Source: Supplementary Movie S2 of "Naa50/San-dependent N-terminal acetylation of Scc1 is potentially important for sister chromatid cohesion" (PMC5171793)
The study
The authors ask what Naa50/San, an N-terminal acetyltransferase encoded by the Drosophila gene separation anxiety (san), does during cell division. They use fly genetics, biochemistry and live imaging of cultured Drosophila S2 cells.

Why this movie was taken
It shows a cell depleted of San, 96 h after treatment with double-stranded RNA against san; a separate movie shows a control RNAi cell. The cells stably express GFP-Histone H2B (chromosomes) and mCherry-α-tubulin (microtubules). Three panels show the same cell: the layout indicates tubulin in grey at left, H2B in grey in the middle, and the merge at right with H2B green and tubulin red. Frames are maximum projections of 5 planes 0.8 µm apart, taken every 30 s with a 100x objective and deconvolved. The printed clock runs from 00:00:00 to 01:00:00 (h:min:s). No scale bar is visible in the frames supplied. The white arrowhead in the middle panel was added by the authors to mark one object in the H2B channel at different time points.

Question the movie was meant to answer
How do the chromosomes and the spindle behave over time in a dividing cell with reduced San?

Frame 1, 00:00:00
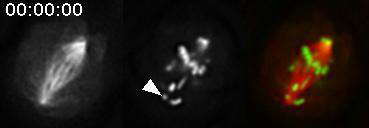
The cell is in mitosis with a bipolar spindle already built, but its chromosomes are not gathered at one equator. In a normal S2 division, kinetochores attach sister chromatids to microtubules from opposite poles. Cohesin, a ring complex, holds the sisters together against that pull, so pairs settle midway under tension. The spindle checkpoint delays anaphase until kinetochores are attached; separase then cuts cohesin and the sisters part together.

San adds acetyl groups to protein N-termini, and earlier fly and human-cell work linked it to sister chromatid cohesion. The experiment asks whether chromosomes can align, stay paired and segregate when San is depleted.

Here tubulin shows dense microtubule bundles between one tightly focused pole and one broader pole. H2B shows condensed chromosomes, some lying across mid-spindle like a partial plate, with others dispersed toward and at both poles. The arrowed object is a small chromatin body beside the focused pole, perhaps a single chromatid or a small chromosome.

This is not two clean anaphase sets. Probably some sisters have separated early and been drawn poleward, but late congression of intact chromosomes or a disordered anaphase would also fit. One frame cannot tell these apart; later movement should.

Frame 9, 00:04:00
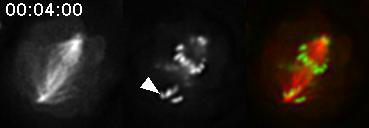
The cell is still held in mitosis, with individual chromosomes moving independently rather than in a shared anaphase. In a normal S2 anaphase, four minutes would carry two sister sets well apart. Here the mid-spindle row persists and the spindle keeps roughly the same length, so disordered anaphase now looks less likely and an active checkpoint more likely.

Between 0:30 and 1:30 the thick chromatin at one end of the row resolves into two bodies, and one stays apart from the row. This could be sisters separating, but neighbouring chromosomes parting or rotating would look the same. A thin chromatin rod lying along the spindle axis slides to the focused pole and joins the arrowed body's group, probably drawn in by kinetochore-microtubule shortening or dynein.

The polar chromosomes do not congress, as expected if they are single chromatids lacking an opposing sister attachment, though four minutes is short. The off-axis chromatin fades, perhaps leaving the imaged depth.

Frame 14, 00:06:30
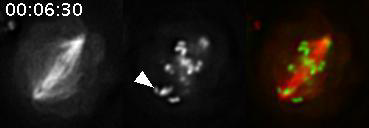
The mid-spindle row is losing its order while the cell stays in mitosis. Chromatin at one end gathers into a cluster lying to the side of the spindle axis, and a gap opens between it and the rest, which becomes an irregular clump. This happens gradually over about two minutes, without the synchronous poleward sweep of anaphase, and the spindle lengthens only slightly.

Such scattering is expected if weakened cohesion lets sisters come apart under spindle pull, because single chromatids cannot hold a balanced position between the poles. Unstable attachments of intact chromosomes could look similar, and no pair is clearly seen splitting here.

The off-axis chromatin sharpens into a compact body, and fainter pieces show between the row and the arrowed pole. Both probably moved within the imaged depth, supporting the idea that the earlier fading was a focus effect. The arrowed body and its neighbours remain by their pole, still not congressing. The formerly broad pole now tapers more tightly, so microtubule focusing there is still changing.

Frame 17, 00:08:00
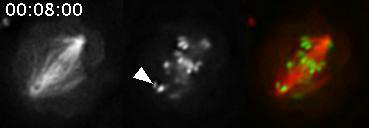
The cell stays held in mitosis: the spindle gets no longer and no chromosomes move poleward together, so neither anaphase chromosome movement nor spindle elongation has begun. Instead the spindle loosens sideways, as microtubule bundles splay out along both flanks and fan from the arrowed pole. Some of these probably reach off-axis chromosomes, but a slight roll of the spindle could also expose them.

The arrowed pole, tightly focused at the start, is now rounded around a small tubulin-poor gap. The brightest polar chromosome sits in that gap, so its chromatin is probably pushing microtubules aside from within the pole. This chromosome shortens from a rod to a compact body, probably by turning or drawing its trailing end poleward. Such deep retention fits a chromatid with no sister pulling back, but a pair attached only to that pole would behave alike.

The side cluster remains apart from the mid-spindle clump, and nothing congresses. The off-axis body brightens until about 07:00 and then falls back to its 06:30 level, so it is probably drifting through the imaged depth.

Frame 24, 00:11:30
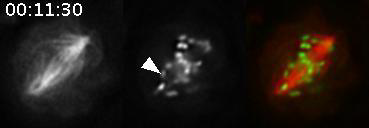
The arrowed chromatin body leaves its pole and travels along the spindle flank toward mid-spindle, while the brighter chromosome beside it stays at the pole. Because the two separate, a shift of the whole spindle cannot explain this. The movement is steady, covering roughly a sixth of the spindle's length in 3.5 minutes. This revises the earlier impression that the polar chromatin was locked in place.

The body was probably pushed outward by chromokinesins, carried along microtubules by a CENP-E-type motor, or recaptured by microtubules from the opposite pole. A lone chromatid, with no sister holding it, could switch poles this way, but a late-congressing intact chromosome would start out similarly. What matters now is whether it stops at the equator or carries on.

The side cluster resolves into discrete bodies, two of them lying closely side by side; they could be sisters or neighbours. The spindle lengthens only slightly and no shared poleward movement begins, so the cell still appears to be before anaphase.

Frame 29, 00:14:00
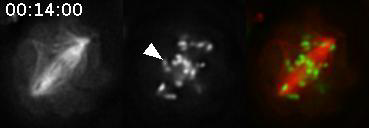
The arrowed chromatin body continues away from its pole and reaches the mid-spindle region, still out on the flank. On the way it meets a second small body: the two blur together between 12:00 and 13:00, then resolve again with the arrowed one now on the far side. They probably slid past each other, although identity is uncertain during the overlap. Two lone chromatids could pass like this, each following its own microtubules, but neighbouring intact chromosomes could too. It has not settled in the clump, so whether it stops or crosses is still open.

A hazy part of the mid-spindle clump gathers into a compact body nearer the arrowed pole, so the clump keeps loosening piecemeal. The side-by-side bodies seen at 11:30 now overlap, leaving their relationship unresolved.

Microtubules bow out beside the spindle, probably astral bundles from both poles meeting off-axis. The spindle does not elongate and the bright polar chromosome stays put, consistent with continued mitotic delay.

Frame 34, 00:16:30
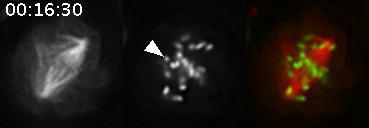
The spindle loses its compact shape while the cell remains held in mitosis. Microtubule bundles splay apart and bow outward, and the poles draw about 6% closer as the arrowed body's original pole shifts sideways. That is the opposite of anaphase elongation. Uneven chromosome attachments may be unbalancing the forces across the spindle, though some tilt in depth would also shorten its projection. The same pole narrows and loses its tubulin-poor gap although the bright chromosome stays there, so that chromosome alone is a weaker explanation for the gap.

The arrowed chromatin body slows, creeping only slightly onward along the flank, while the body it passed drops back toward the original pole. Their spacing roughly doubles, so they are moving independently. The pause could be balanced forces or a weak attachment; it does not prove biorientation.

Hazy chromatin near the opposite pole sharpens into a string of three separate bodies by about 15:30, so several chromosomes or chromatids are held at that end too. Side-cluster chromatin strings out until it abuts the clump, while a compact body edges toward the original pole. Chromosomes are still being redistributed, without forming a plate.

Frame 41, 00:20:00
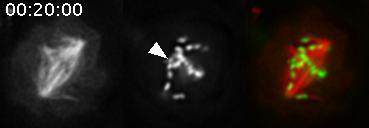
The cell remains in mitotic delay, with single chromosomes still changing direction while the poles draw only about 5% closer. The clearest case is the compact body last seen edging toward the arrowed body's original pole: it reverses, travels back along its own flank and joins the chromatin at the end of the mid-spindle row farthest from the side cluster, all within about 2.5 minutes. That end then tightens into one bright mass, so a rough plate is partly re-forming, unlike at 16:30. Reversals suggest attachments being released and remade, probably by Aurora B correction; a lone chromatid or an intact chromosome not yet bioriented could behave this way.

The arrowed body barely advances. It dims and comes to abut clump chromatin, making its identity less certain, and it has neither clearly crossed nor settled. Chromosomes persist at both poles.

Flank microtubules draw inward and converge on a small focus beside the spindle, perhaps bundled minus ends. A new bundle grows from the original pole past a nearby chromosome, perhaps an astral fibre.

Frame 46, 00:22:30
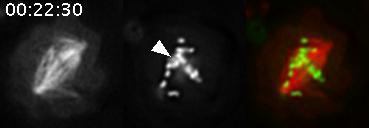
The cell remains in mitotic delay, and chromatin near the pole opposite the arrowed body's original pole now moves inward. Two bodies of the string there draw away from that pole and join the mid-spindle clump by about 21:30, while the faintest one, nearest the pole, disappears, perhaps moving with them or leaving focus. The movement resembles congression, probably by chromokinesin push or pull toward the other pole, but joining the clump does not show biorientation. Chromosomes by the original pole simply follow it as the spindle turns slightly.

The bright mass at the far end of the row proves loosely packed: it strings outward, then resolves into closely apposed bodies with a fainter tail. These could be sisters or neighbours. The arrowed body can no longer be separated from the clump, so its fate is uncertain.

The small microtubule focus beside the spindle fades as flank bundles arch toward the opposite pole. Probably dynein and Ncd are gathering stray minus ends there. Pole separation barely changes, so anaphase elongation has still not begun.

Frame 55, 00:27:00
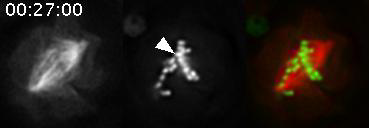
The cell is still held in mitosis, but its mid-spindle chromatin now forms its clearest plate since the order was lost. The clump separates into two populations: one lines up as an almost continuous row across the spindle axis, and the other forms a looser trail of small bodies toward the arrowed body's original pole. A body left over from the earlier side cluster, lying beyond the row's outer end, closes its gap and joins by about 26:00. A neighbour on the opposite-pole side then draws in, and the bright mass on the other flank forms the row's other end.

Such alignment suggests that some chromosomes still have paired sisters under balanced tension, weakening any reading of complete cohesion loss. Lone chromatids attached to both poles, or held by polar ejection forces, could also sit there. The arrowhead now points at the row, but the body cannot be resolved within it.

The chromosomes by the original pole stay put. The spindle lengthens only slightly, mainly as that pole moves outward, and its bundles draw closer together; no shared poleward movement begins.

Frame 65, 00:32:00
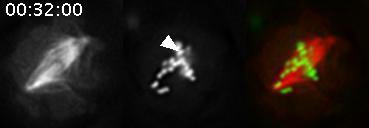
The cell remains in mitotic delay, and its clearest plate proves short-lived. From about 28:30 a gap opens between the end of the row marked by the arrowhead and the rest, while the trail toward the arrowed body's original pole joins the remaining row as a bent chain. The alignment at 27:00 is therefore weaker evidence for paired sisters under balanced tension; poorly held chromatids or unstably attached chromosomes probably paused there.

The marked group loosens into a small cluster, and a faint body parts from it toward the opposite pole by 32:00, perhaps drawn that way or coming into focus. The arrowed body still cannot be resolved individually. At the row's other end, chromatin compacts into a bright mass and shifts inward as the spindle narrows.

The spindle lengthens by roughly a tenth as its bundles draw together, probably through cross-linking and sliding motors. Anaphase still seems not to have begun, since the mid-spindle chromatin does not divide into two poleward sets and the polar chromosomes simply stay with their pole.

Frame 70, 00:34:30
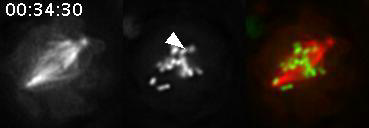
The cell remains in mitotic delay, and its mid-spindle row now sheds chromatin from both ends toward the pole opposite the arrowed body's original pole. The faint body seen parting at 32:00 moves farther out and brightens by about 33:30. From 33:00, a small body at the row's other end also pulls free, so the earlier departure is less likely to be only a focus effect. Kinetochore microtubules are probably drawing in chromosomes that lack a balancing pull, as expected for lone chromatids, though intact chromosomes attached to one pole would do the same.

This is not anaphase: the trail retracts away from the original pole into the clump, the chromosomes at that pole stay put, and the spindle shortens slightly. The marked cluster opens into distinct bodies, possibly sisters or neighbours.

The opposite pole condenses into a bright microtubule focus, probably through dynein and Ncd gathering minus ends, while bundles separate around the chromatin.

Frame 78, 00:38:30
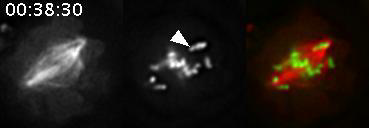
The chromatin marked by the authors is drawn toward the pole opposite its starting one while the cell remains in mitotic delay. By 36:00 the marked body and the faint one ahead of it line up end to end in a rod-like outline pointing poleward, but two or three bright knots still show along it until it tightens. They could be separate chromatids drawn along the same fibres, or one elongated chromosome. The leading end advances until about 37:00, then stalls just short of the pole, where depolymerising kinetochore fibres or dynein probably brought it. The marked trailing end keeps closing, so the outline shortens by about a fifth by 38:30.

If the arrowhead tracks one object, as the authors evidently judged, it has travelled about seven-tenths of the spindle's length since the start. Such pole-switching fits a lone chromatid with no sister restraining it, although its identity was lost in the clump and an intact chromosome attached to one pole remains possible.

The body freed from the row's other end also moves outward, along the flank, as a small rod. The clump meanwhile sends chromatin toward the original pole. Pole separation hardly changes and much chromatin stays mid-spindle, so this is still individual movement rather than anaphase.

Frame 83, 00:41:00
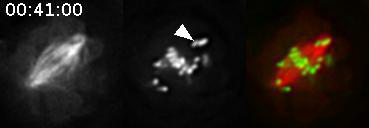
The cell remains in mitotic delay, and the authors' marked chromatin closes further on the pole it approached. As the spindle turns slightly, the rod moves with that pole; its leading end comes level with the microtubule focus, and its marked trailing end advances by about a twentieth of the spindle's length. By 41:00 a notch again sets the marked knot off from the rest of the rod. This looks like stable attachment to one pole, with little pull from the other, as expected for lone chromatids; an intact chromosome attached only there would behave alike. The tubulin at this pole forms a small fork around the rod from about 38:30, so chromatin may again be wedging bundles apart.

The row-end rod on the flank stops advancing and dims, probably by leaving the imaged depth. At the clump's other side, the outermost body parts slightly from the chromosomes at the original pole and stays near the clump, against the direction of the spindle's turn. Its movement is therefore probably its own. The clump lies roughly across the spindle as an uneven row, flank bundles draw inward, and pole separation is unchanged, so there is still no anaphase.

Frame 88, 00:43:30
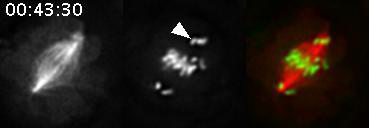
The cell remains in mitotic delay, and the mid-spindle chromatin draws in again. The outermost body, which had parted from the chromosomes at the arrowed body's original pole, moves steadily into the clump with its faint trailing chromatin. By 43:30 the row is more compact across the spindle. The body was probably pulled by microtubules from the far pole or pushed by chromokinesins. Such congression could come from an intact pair, but earlier rows here came apart, so it does not show stable biorientation.

The flank rod sharpens around 42:00, supporting a focus effect behind its earlier dimming. It then bends and shifts slightly inward, though the spindle's turning accounts for some of this.

The marked rod stays with its new pole, swinging further across the spindle axis, consistent with continued one-sided attachment. The original pole tightens into a sharp focus, probably through minus-end gathering, while its two chromosomes stay beside it. Pole separation barely changes, so there is still no sign of anaphase.

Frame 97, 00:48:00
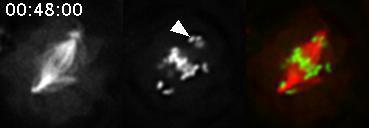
The cell is still held in mitosis, and the marked rod at the pole it reached resolves further into separate parts. Its marked inner end keeps its outline while its outer end broadens and dims from about 45:00, and by 48:00 two further bodies are resolved there, one faint and turned toward mid-spindle. These may be separate chromatids gathered at one pole, though bending arms or a chromosome partly out of focus would look similar.

The row consolidates into a bent, nearly continuous mass as a small body joins it. The flank rod closes on the row by about 46:00, then parts again, while faint chromatin appears off the opposite end, either shed or entering focus. Alignment thus remains incomplete.

A faint lateral microtubule bundle, already reaching from the original pole at the start of this interval, thickens from about 46:00 and lies well away from the main spindle. It is probably an astral or split-off fibre; no chromosome visibly follows it. Pole separation hardly changes, so there is no anaphase elongation.

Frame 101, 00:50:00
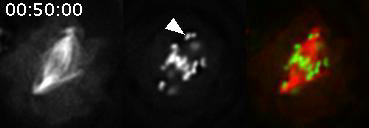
The cell is still held in mitosis, and the group at the pole the marked chromatin reached now comes apart. Two small bodies, one of them marked, stay side by side and move with that pole as the spindle turns, while the faint third body lags inward and its gap from them roughly doubles. This strengthens the view that the rod was composite. The third body also blurs, so it is probably sinking in depth as well as losing its poleward pull. The remaining two could be sisters or merely neighbours.

The row loosens again: one end rounds into a knob on a narrow neck, and the rod at the other end stands out more from the mass. The faint chromatin beside the row sharpens into a small body joined to it by a strand, so it was probably entering focus rather than being shed.

The lateral bundle from the original pole lengthens and straightens, its tip reaching past that rod end, perhaps an astral fibre probing for chromosomes. Pole separation is unchanged, so there is no anaphase elongation.

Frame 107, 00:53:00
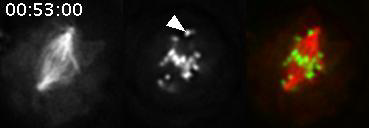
The cell is still held in mitosis, but chromatin continues to leave the mid-spindle row piecemeal. The knob at one end of the row is drawn toward the pole holding the marked chromatin; its neck thins and the two no longer visibly connect by about 52:30. At the other end, the rod bends and then resolves, around 52:00, into two bodies spaced roughly along the spindle axis. These could be sisters parting after weakened cohesion, but neighbouring chromosomes or a faint flank body moving in would look similar.

A body on the original-pole side of the row sharpens, probably entering focus, and the gap between it and that pole nearly halves, partly because the pole itself shifts. The older chromosomes at that pole dim, probably sinking out of focus.

Microtubules are reorganising beside the bent rod. The lateral bundle from the original pole swings inward and arches to meet fibres from the opposite pole, probably through antiparallel cross-linking; by 53:00 a straight bundle from the opposite pole runs down that flank. Such fibres may have pulled on the rod, though contact is not resolved.

The marked body stays at its pole as its companion dims. The spindle shortens by about 5%, arguing against anaphase elongation.

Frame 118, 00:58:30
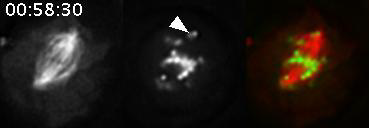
The cell is still held in mitosis nearly an hour on, and chromatin keeps leaving the mid-spindle row one body at a time. Following the earlier knob, a second body separates from the same end by about 56:00 and moves toward the pole holding the marked chromatin. A further knob then stands out behind it. Repeated departures fit poorly restrained single chromatids, though intact chromosomes with unstable attachments could do the same.

The remaining row fuses into a bent, nearly continuous mass. At its other end, one of the two bodies resolved at 52:00 merges into it, while the other stands apart from about 56:00, then dims. Their different fates do not settle whether they were sisters.

The flank bundles join into a continuous arch between the poles by 58:30 and the spindle broadens, probably as antiparallel microtubules cross-link. The poles draw about 5% closer, arguing against anaphase. The marked body dims as its companion brightens, so the companion's earlier dimming was probably a focus effect; both stay at their pole. At the original pole the older chromosomes fade to a haze, leaving the recently arrived compact body as the clearest chromatin there.

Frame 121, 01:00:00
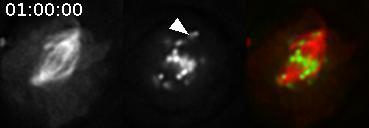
The cell reaches the end of the hour still in mitosis: chromatin remains mid-spindle and at both poles, with no shared poleward movement. The poles separate only marginally, too little to suggest anaphase elongation. The row's free end draws in, and the row breaks up into a compact, knobbly mass, probably as chromosomes turn and shift on their attachments.

Beside the departed bodies, a short microtubule bundle stands out from the flank and angles toward the pole holding the marked chromatin. It is probably the kinetochore fibre of one of them, supporting one-sided attachment, though the contact is not resolved. The bodies advance no further. The marked body stays with its pole. At the original pole the compact body settles about a tenth of the spindle's length away, while the chromosomes held there earlier are too blurred to follow individually.

Over the hour, scattered chromosomes, transient alignment and apparent pole-switching fit weakened cohesion with a persistent checkpoint. No sister pair was unambiguously seen separating, so unstable attachment of intact chromosomes remains possible, and this cell alone cannot establish San's role without the control.

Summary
In mitosis, cohesin normally holds sister chromatids together so that opposing kinetochore fibres can balance them at the equator, and the spindle checkpoint delays anaphase until attachment is complete. In this San-depleted cell, the spindle is already bipolar at 00:00:00, but chromosomes lie both mid-spindle and at the poles. From about 06:30 the mid-spindle row loses its order. The arrowed body leaves its pole between 08:00 and 11:30, nears mid-spindle by 14:00, then merges with other chromatin around 22:30. Chromatin realigns by 27:00, loosens from 28:30, gathers again by 43:30 and sheds bodies until the end. By 38:30 the authors' marked chromatin is near the opposite pole, where it stays. Microtubule bundles splay, arch and refocus. The spindle shortens by about 15% between 11:30 and 24:00, recovers by 32:00, and ends about 12% shorter than it began, so it never elongates beyond its starting length as in anaphase. Chromosomes never part as two sets within the hour, so the cell probably remains under checkpoint arrest, with attachments repeatedly lost and remade.

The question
The movie answers this partly. It shows clearly that chromosomes in this cell fail to hold a stable plate, move individually and do not enter anaphase within an hour, while the spindle stays bipolar (00:00:00, 14:00, 32:00, 43:30, 01:00:00). The paper's control cell instead goes from a bipolar spindle at 06:00 to a compact plate by 14:00 and parts its sisters together at 18:00. Apparent pole-to-pole travel of the marked body (08:00–14:00 and 34:30–41:00) fits a lone chromatid, as the authors label it, after premature loss of cohesion. That cause is inferred: no sister pair was unambiguously seen splitting, the body was unresolvable within the clump, and cohesin and checkpoint proteins are unlabelled. Partial cohesion loss is a real alternative: in fly embryos and neuroblasts, removing most cohesin can leave sisters joined yet misaligned, with unstable attachments and prolonged mitosis (PMC6168270). Mitosis began before the recording. Attributing the behaviour to San needs more cells and RNAi-resistant rescue.

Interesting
Two chromosomes beside the arrowed body's original pole stay there for about 50 minutes, until they blur, while the arrowed body leaves. Attachment stability may differ between chromosomes; the small body might also be one of the fly's tiny fourth chromosomes. I am confident of the contrast, but unsure of the cause. Labelled centromeres and chromosome-specific probes, with Aurora B inhibition, would test this.

Mid-spindle rows form twice (27:00, 43:30) and loosen afterwards. Single chromatids may be held there by merotelic attachments or polar ejection forces, without paired sisters. I am moderately confident of the cycling, less of the mechanism. Measuring CID-labelled kinetochores for pairing and stretch, and depleting the chromokinesin Nod, would separate these.

The spindle shortens and recovers while its flank bundles splay, and finally shortens again as they bow into arches (16:30, 24:00, 32:00, 58:30–01:00:00). Lost sister tension or prolonged arrest may reorganise bridging microtubules, although tilt in depth would also change the projected length. I am confident of the shape change, unsure of its cause. Comparing cohesin-depleted cells with control cells arrested equally long by proteasome inhibition would help.

